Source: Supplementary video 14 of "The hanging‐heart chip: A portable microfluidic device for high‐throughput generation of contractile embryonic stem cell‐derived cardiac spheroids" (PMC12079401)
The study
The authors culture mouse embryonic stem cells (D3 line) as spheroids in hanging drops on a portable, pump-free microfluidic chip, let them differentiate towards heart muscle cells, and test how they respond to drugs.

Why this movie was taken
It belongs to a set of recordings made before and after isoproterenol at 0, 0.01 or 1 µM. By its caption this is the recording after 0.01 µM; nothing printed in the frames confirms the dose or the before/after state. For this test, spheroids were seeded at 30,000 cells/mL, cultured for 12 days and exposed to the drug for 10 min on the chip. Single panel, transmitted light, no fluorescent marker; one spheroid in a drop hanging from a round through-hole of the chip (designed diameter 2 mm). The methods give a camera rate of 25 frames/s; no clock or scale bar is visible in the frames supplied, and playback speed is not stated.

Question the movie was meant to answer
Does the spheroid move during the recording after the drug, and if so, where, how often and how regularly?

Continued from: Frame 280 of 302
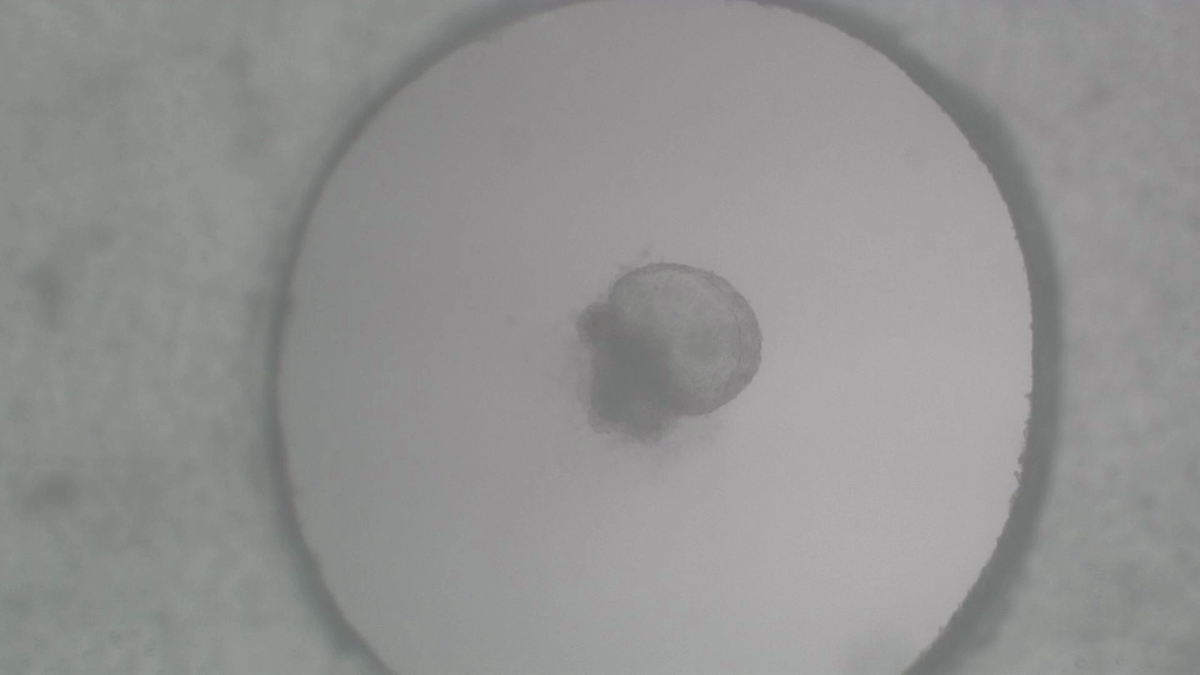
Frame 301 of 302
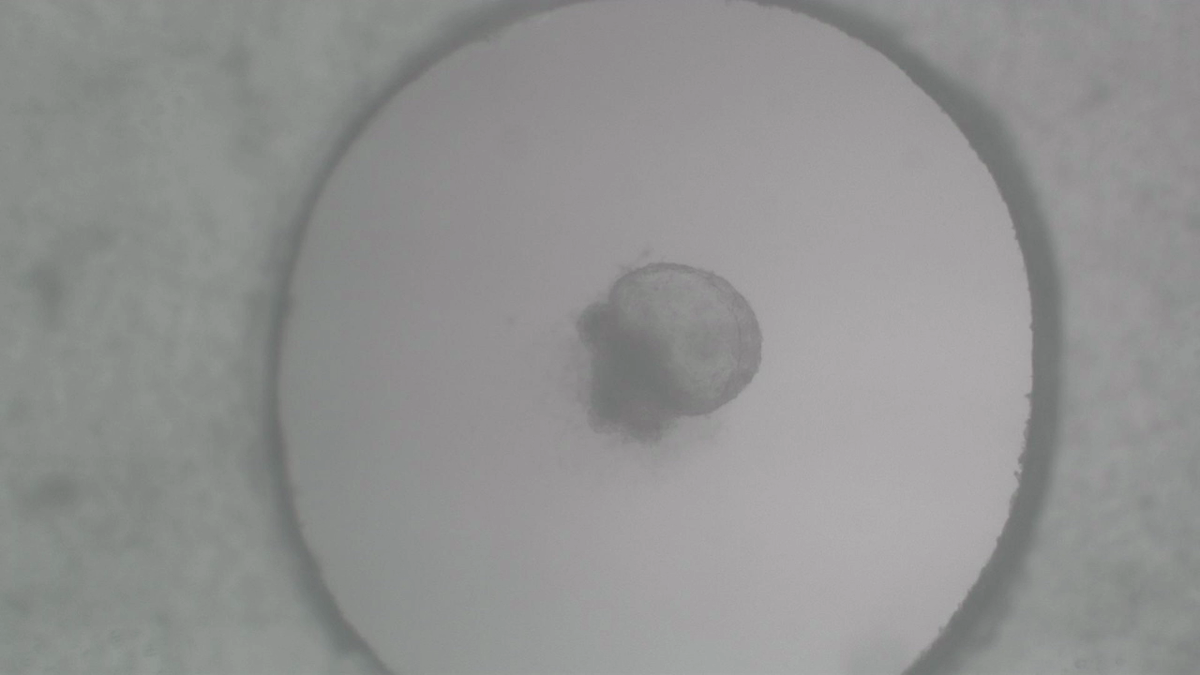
The spheroid ends the recording relaxed, about 10 s in, after a last twitch at about frame 290, again 0.60 s after the one before. It has beaten 16 times in all, with a mean interval of 0.62 s, or about 1.6 beats per second, and an interval spread of about 4%, close to what the frame rate can resolve.

The movie's question can therefore be answered: the spheroid moves, weakly but regularly, chiefly where the border of the dense mass meets the lobe. The strength of the twitch shows no steady rise or fall from first beat to last, so nothing suggests fatigue or a drug effect still building up during these seconds. A steady pacemaker with working excitation and contraction is the simplest reading, and heart muscle is the likely tissue, although no marker identifies it. Whether isoproterenol changed the rate or the force cannot be read from this recording alone.

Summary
The spheroid is an embryoid body in which stem cells are differentiating into mixed tissues. It has a translucent lobe about 0.4 mm across, probably a fluid-filled cyst, beside a dense mass with a ragged fringe. It beats weakly but regularly. Sixteen times in about 10 s, the border of the dense mass where it meets the lobe is pulled inward by about 3 µm and recoils. The pull takes about 0.1 s and the recoil about 0.2 s, and the spheroid rests fully between beats. The first beat peaks at about frame 10 and the last at about frame 290. The lobe's far wall bulges by only about 0.4 µm at each beat, so it probably follows passively.

This is what heart muscle would do when pacemaker-like cells fire, gap junctions spread the excitation and calcium triggers sarcomere shortening, although no marker identifies the cells. The movement is too small to see easily by comparing single frames. The rim of the hole does not share it, and it differs from the light bands that roll across the whole image at about 1.1 per second. The presumed cyst does not shrink, and the whole body turns by only about 0.4 degrees.

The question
Answered for movement, not for the drug. The spheroid moves at one main site, about 1.6 times per second (mean interval 0.62 s), with an interval spread of about 4%, near the limit of the frame rate. Every sixth frame repeats the one before, which fits a 25 frames/s camera played at 30, so the recording lasts about 10 s rather than 12.

The isoproterenol effect cannot be judged safely because the captions do not pair up. The video captioned as before 0.01 µM shows a different body with two lobes, and that body appears again in the video captioned as after 1 µM. The present spheroid most resembles, after rotation, the one captioned as before 1 µM, which beats about 2.1 times per second. If those two are its before and after, the rate fell rather than rose, and the dose here may be 1 µM. That is an inference from shape, and temperature or handling could also slow the beat.

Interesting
First, the beat is strongest at one edge of the dense mass. The contracting patch is probably small and local, with the cyst as passive load, but a patch deep in the mass could also pull most on this edge. I am confident of the site of largest movement, less so of the site of the muscle. Cardiac troponin T and alpha-actinin staining with calcium imaging would locate the muscle and its pacemaker.

Second, the rhythm is slow for a body expected to be under adrenergic drive. Embryoid bodies from a D3-derived line averaged 3.9 beats per second, rising to 5.7 with 1 µM isoprenaline, in other work (PMC3732289). Cooling, immature receptors or weak drug delivery could explain this. My confidence in any one is low. Repeating the recording on one tracked spheroid at controlled temperature, with a beta-blocker control, would test it.

Third, the lobe has an inner contour parallel to its outer edge. This could be a layered cyst wall with endoderm-like epithelium around fluid; one study found cystic embryoid bodies closer to embryonic endoderm than to yolk sac endoderm (PMC4454777). I am moderately confident of a cyst, but not of its layers. Optical sections stained for laminin, GATA4 and SOX17 would test this.

